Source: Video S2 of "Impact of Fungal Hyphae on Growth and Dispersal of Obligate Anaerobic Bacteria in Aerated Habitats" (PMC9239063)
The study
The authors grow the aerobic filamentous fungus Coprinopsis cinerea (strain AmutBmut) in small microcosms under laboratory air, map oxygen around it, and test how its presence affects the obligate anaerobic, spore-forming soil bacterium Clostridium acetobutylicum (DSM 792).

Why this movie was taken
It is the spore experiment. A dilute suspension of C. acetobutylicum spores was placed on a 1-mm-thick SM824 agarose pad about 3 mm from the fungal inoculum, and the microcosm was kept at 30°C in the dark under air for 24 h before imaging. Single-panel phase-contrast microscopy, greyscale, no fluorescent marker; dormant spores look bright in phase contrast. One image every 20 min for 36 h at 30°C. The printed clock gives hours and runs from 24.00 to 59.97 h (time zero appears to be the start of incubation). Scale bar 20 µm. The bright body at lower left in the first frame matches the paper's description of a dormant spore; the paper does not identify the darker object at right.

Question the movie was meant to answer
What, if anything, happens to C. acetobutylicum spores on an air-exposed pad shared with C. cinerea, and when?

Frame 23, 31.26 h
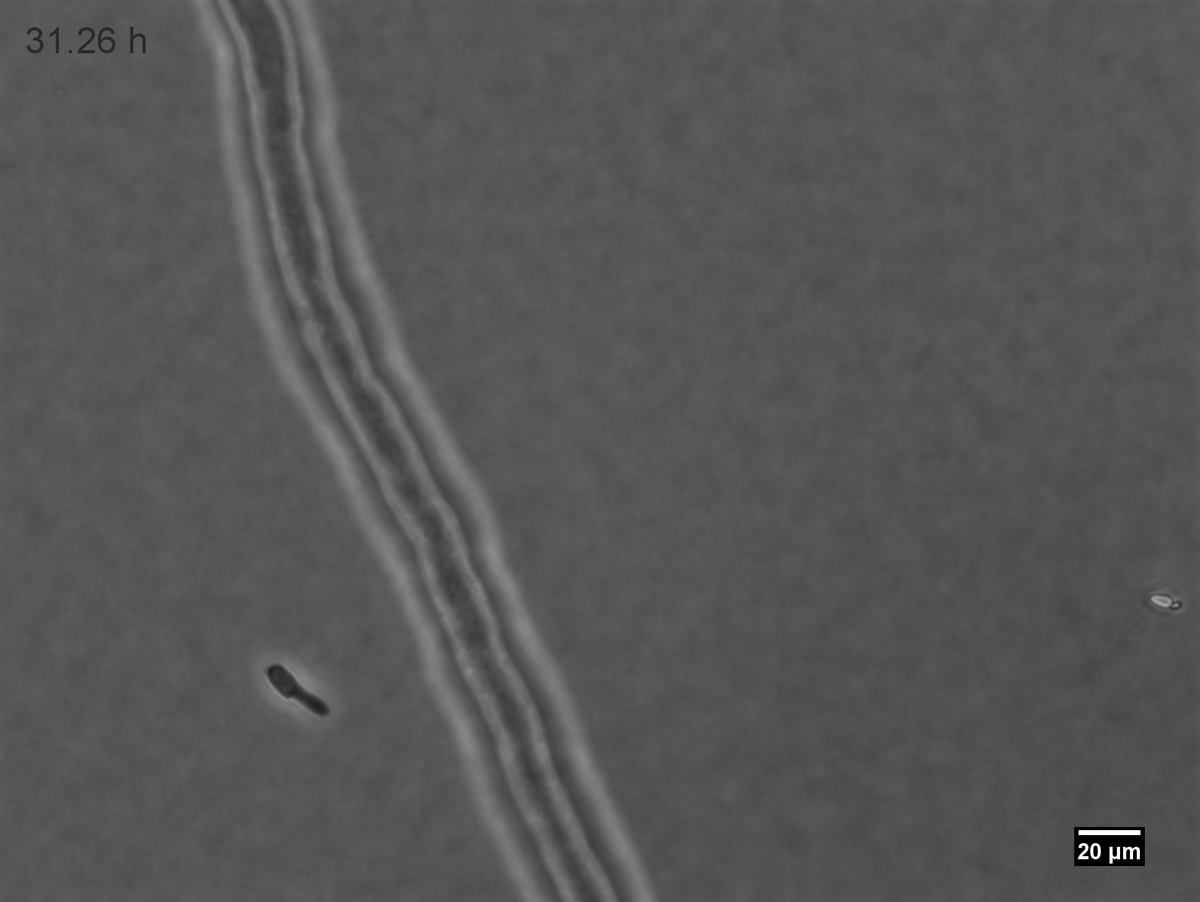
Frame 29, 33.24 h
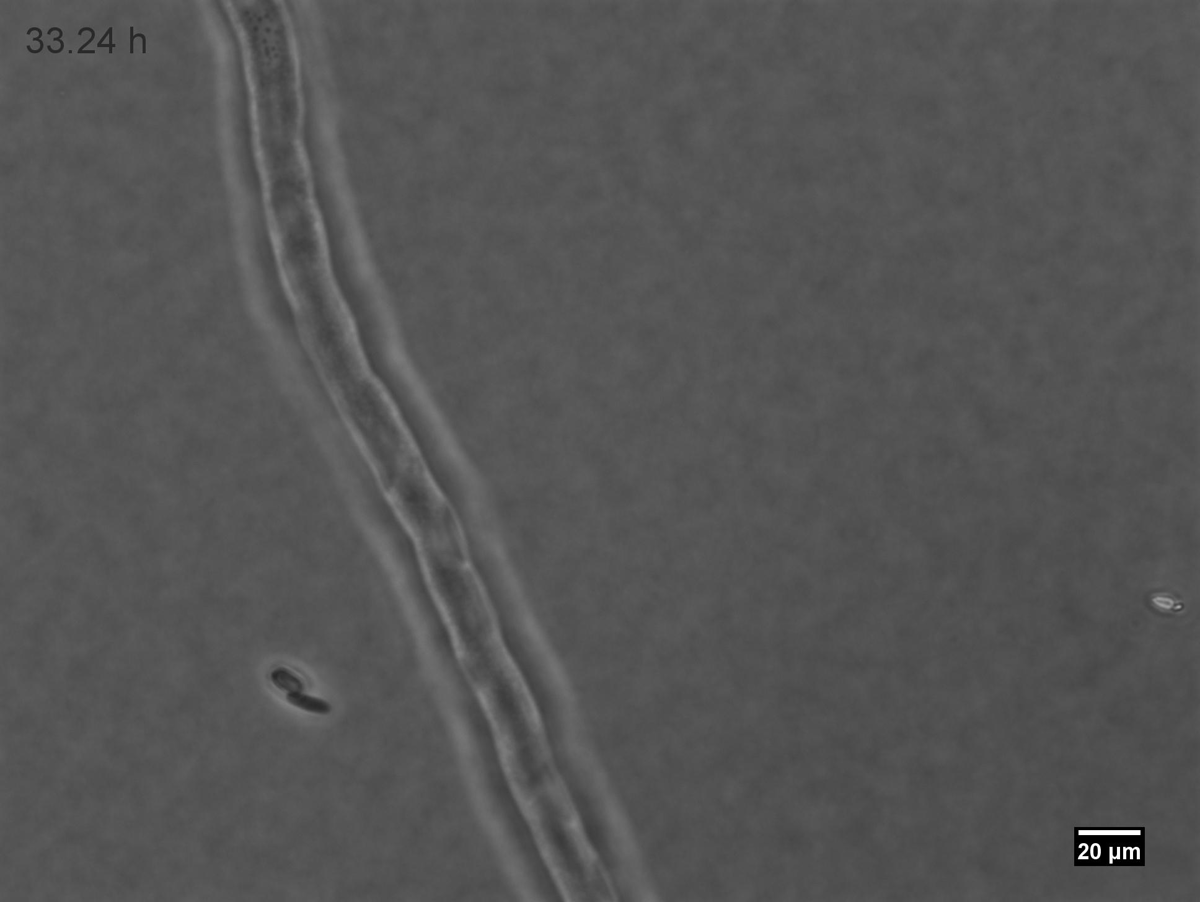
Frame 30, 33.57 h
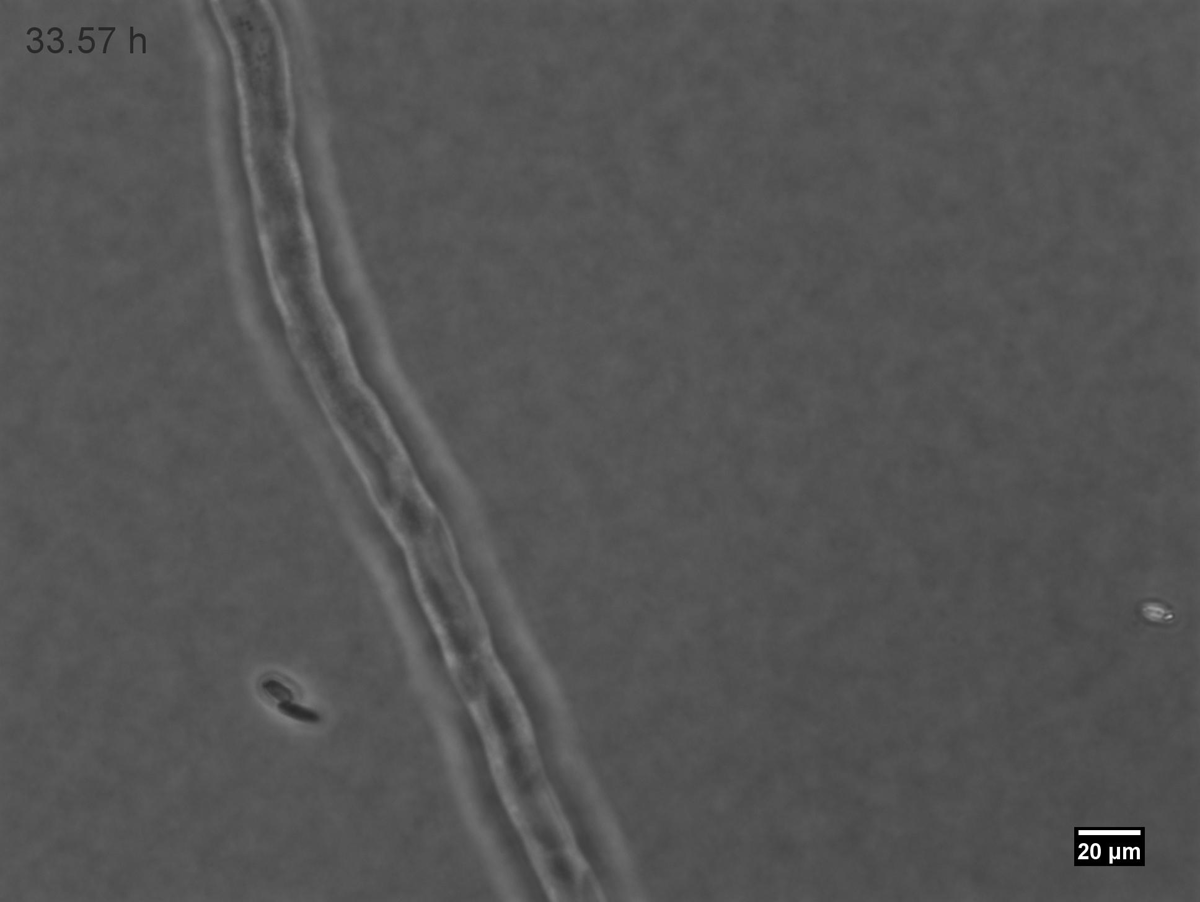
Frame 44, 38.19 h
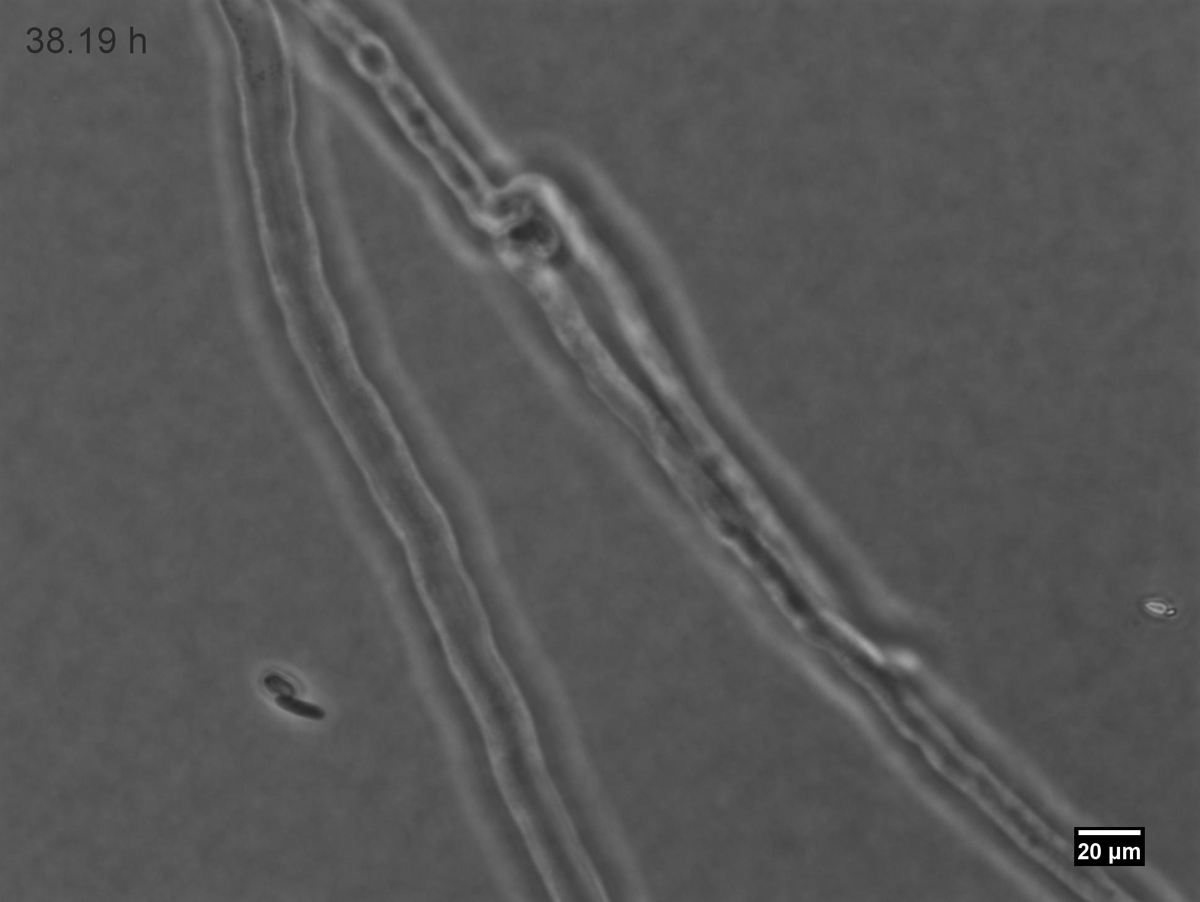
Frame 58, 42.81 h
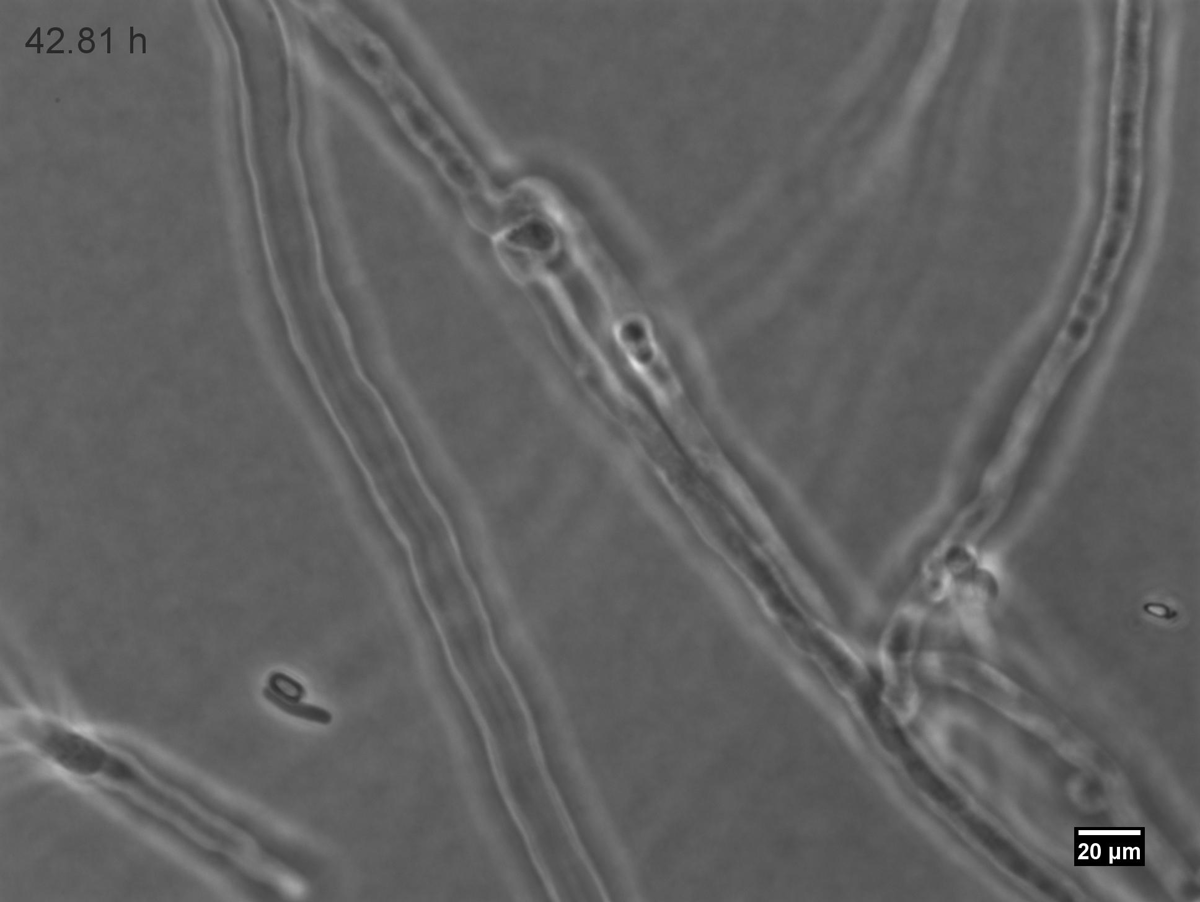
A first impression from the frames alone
Outgrowth and fast growth are about 15 h apart, joined by a steadily rising growth rate. Seen: a phase-dark rod is out by 31.26 h, barely changes until about 34 h, then lengthens with doubling times of roughly 18, 10, 5 and finally about 1 h (values from the notes). Few new hyphae enter the focal plane between about 43.5 and 46 h, just before the fastest rise. Established: this species is an obligate fermenter whose growth air prevents, and its spores tolerate oxygen. Inference: a single cell's growth rate may be reading out a slow local fall in oxygen. Gradual repair, internal detoxification or nutrient arrival could give the same curve. The background predicts germination and growth, but not graded, reversible restraint in one cell.

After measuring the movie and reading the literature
Newborn anaerobe idles 14 hours, then races
In one movie, the one oxygen-hating bacterium seen to hatch from its spore did so as a fungal thread arrived, barely grew for about nine hours, crept for another five, and then within about two hours began doubling its length hourly; the cause of the wait was not tested.

First, what could not be tested: the cause. This is 1 of 1 hatching cell in one movie. There is no local oxygen reading and no anoxic control for spores from this stock.

A Clostridium spore must shed dormancy, emerge and then grow. Here the last two steps are far apart. The rod emerges within one 20-min interval, at 30.93-31.26 h, as the first fungal tip passes. It then almost stops.

Rod length, from half-depth end points along its centreline, goes from 37 px at 31.6 h to 47 px at 39.5 h, 74 px at 43.5 h, 102 px at 45.5 h and 515 px at 48.4 h. The final length-doubling time is about 0.9 h. The gap of 14-15.5 h is real for this cell.

The shape of the curve is less certain. A non-growing body at the right edge shows that focus stepped at frame 30 and drifted over about frames 44-60; rod width moves with it, and the rod's left end comes into view then. Between similarly focused frames 29 and 46, growth is 0.035/h (0.010-0.060); within frames 30-42 it cannot be told from zero. Automatic lengths even fall twice, and differ from hand lengths by up to 10%. From frame 60 on, with both ends visible at similar focus, growth rises from about 0.1-0.2/h to 0.76/h within some 2 h, and one change at 46.5 h fits better than two. 'Steadily rising' should read 'near-arrest, slow growth, then rapid release'.

Why wait? On the paper's oxygen maps the anoxic disc reaches about 3.5 mm at 48 h while visible hyphae reach about 7 mm (by eye), so low oxygen trails the mycelial edge. On nominal clock time, anoxia would reach the spore's 3 mm at about 38-44 h, near the faster growth. Aligned on hyphal arrival instead, it would come at about 56 h, too late. The maps are compatible with an oxygen explanation but do not establish it. Slow intrinsic outgrowth, repair, or a fungal chemical change remain possible. The no-fungus control never hatched, so it cannot separate them. Reversibility is untested.

Fig 3 brackets the pause, but its caption calls longitudinal growth complete when the cell was about to lengthen roughly sixfold. Arrest between germination and outgrowth in air has been proposed for C. difficile. I found no single-cell growth curve for a clostridium hatching beside a fungus, in a limited search. The decisive test is hatching the same spores in full anoxia: if they also idle for 14 h, oxygen is not the reason.

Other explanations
Slow intrinsic outgrowth, damage repair or stressed-spore recovery, independent of current oxygen: 25%. For: single spores vary, and B. subtilis takes 254 +- 34 min from phase-dark to first division. Against: 14-15 h is long for a rich medium. Not testable without the anoxic control.
Fungus-supplied nutrient, pH change or removal of an inhibitor: 15%. For: growth accelerates as hyphae accumulate, and hyphae feed B. subtilis spores. Against: the pad is already SM824 medium. Not testable here.
The cell's own oxygen detoxification gradually winning: 7%. For: clostridia have oxygen-reducing enzymes. Against: one cell on an air-exposed pad; no direct evidence. Could act with the leading explanation.
Measurement artefact (focus, hidden end, shell): 3% for the whole effect, but likely for part of the 39-42 h rise. For: focus control in checks. Against: acceleration at 43.5-48.4 h at similar focus with both ends visible.

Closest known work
NEAREST, opened: PMC9239063 (source): same cell and stages in Fig 3. What is left as new is the measured length curve of 1 cell, the 14-15.5 h pause and the correction to the caption.
PMC2924393 (opened): C. difficile spores begin germination in room air but are proposed to stop before outgrowth because of oxygen. Same separation of steps; differs in species, bulk assays, and in stopping earlier, whereas here a rod has emerged.
PMC3607599 (opened): single-spore B. subtilis time-lapse measuring outgrowth and generation times; germination does not need oxygen while outgrowth does (aerobe, opposite requirement); about 4 h, not 14 h.
PMC11481553 (opened): C. difficile oxygen tolerance and oxygen-reducing enzymes, 0.1-4% O2; populations, no spores or fungus.
PMC4521118 (opened): C. sporogenes emergence is slow and asynchronous even under anaerobic conditions, which favours the intrinsic rival.
PMC5467244 (opened): hyphae enable B. subtilis spore germination through water and nutrients, favouring the nutrient rival.
PMC6495232 (abstract only): type E toxin-producing C. butyricum keeps growing in air, less efficiently.
The source's ref. 35 on C. acetobutylicum growth halted by oxygen was not opened.

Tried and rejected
Fixed-threshold dark area was rejected as a length measure: it includes the shell and the filament leaves the box. Difference-image colony area after frame 68 was rejected: brightness and hyphae change too. A single abrupt switch over the whole record was rejected by model comparison, but not within frames 60-75. The change near 40 h was not accepted as biology after the focus check. The Fig 2 timing match was downgraded because a second reasonable alignment gives about 56 h. The few-new-hyphae claim for 43.5-46 h is compatible with a check, but hyphae outside the focal plane were not counted, so it was not used.

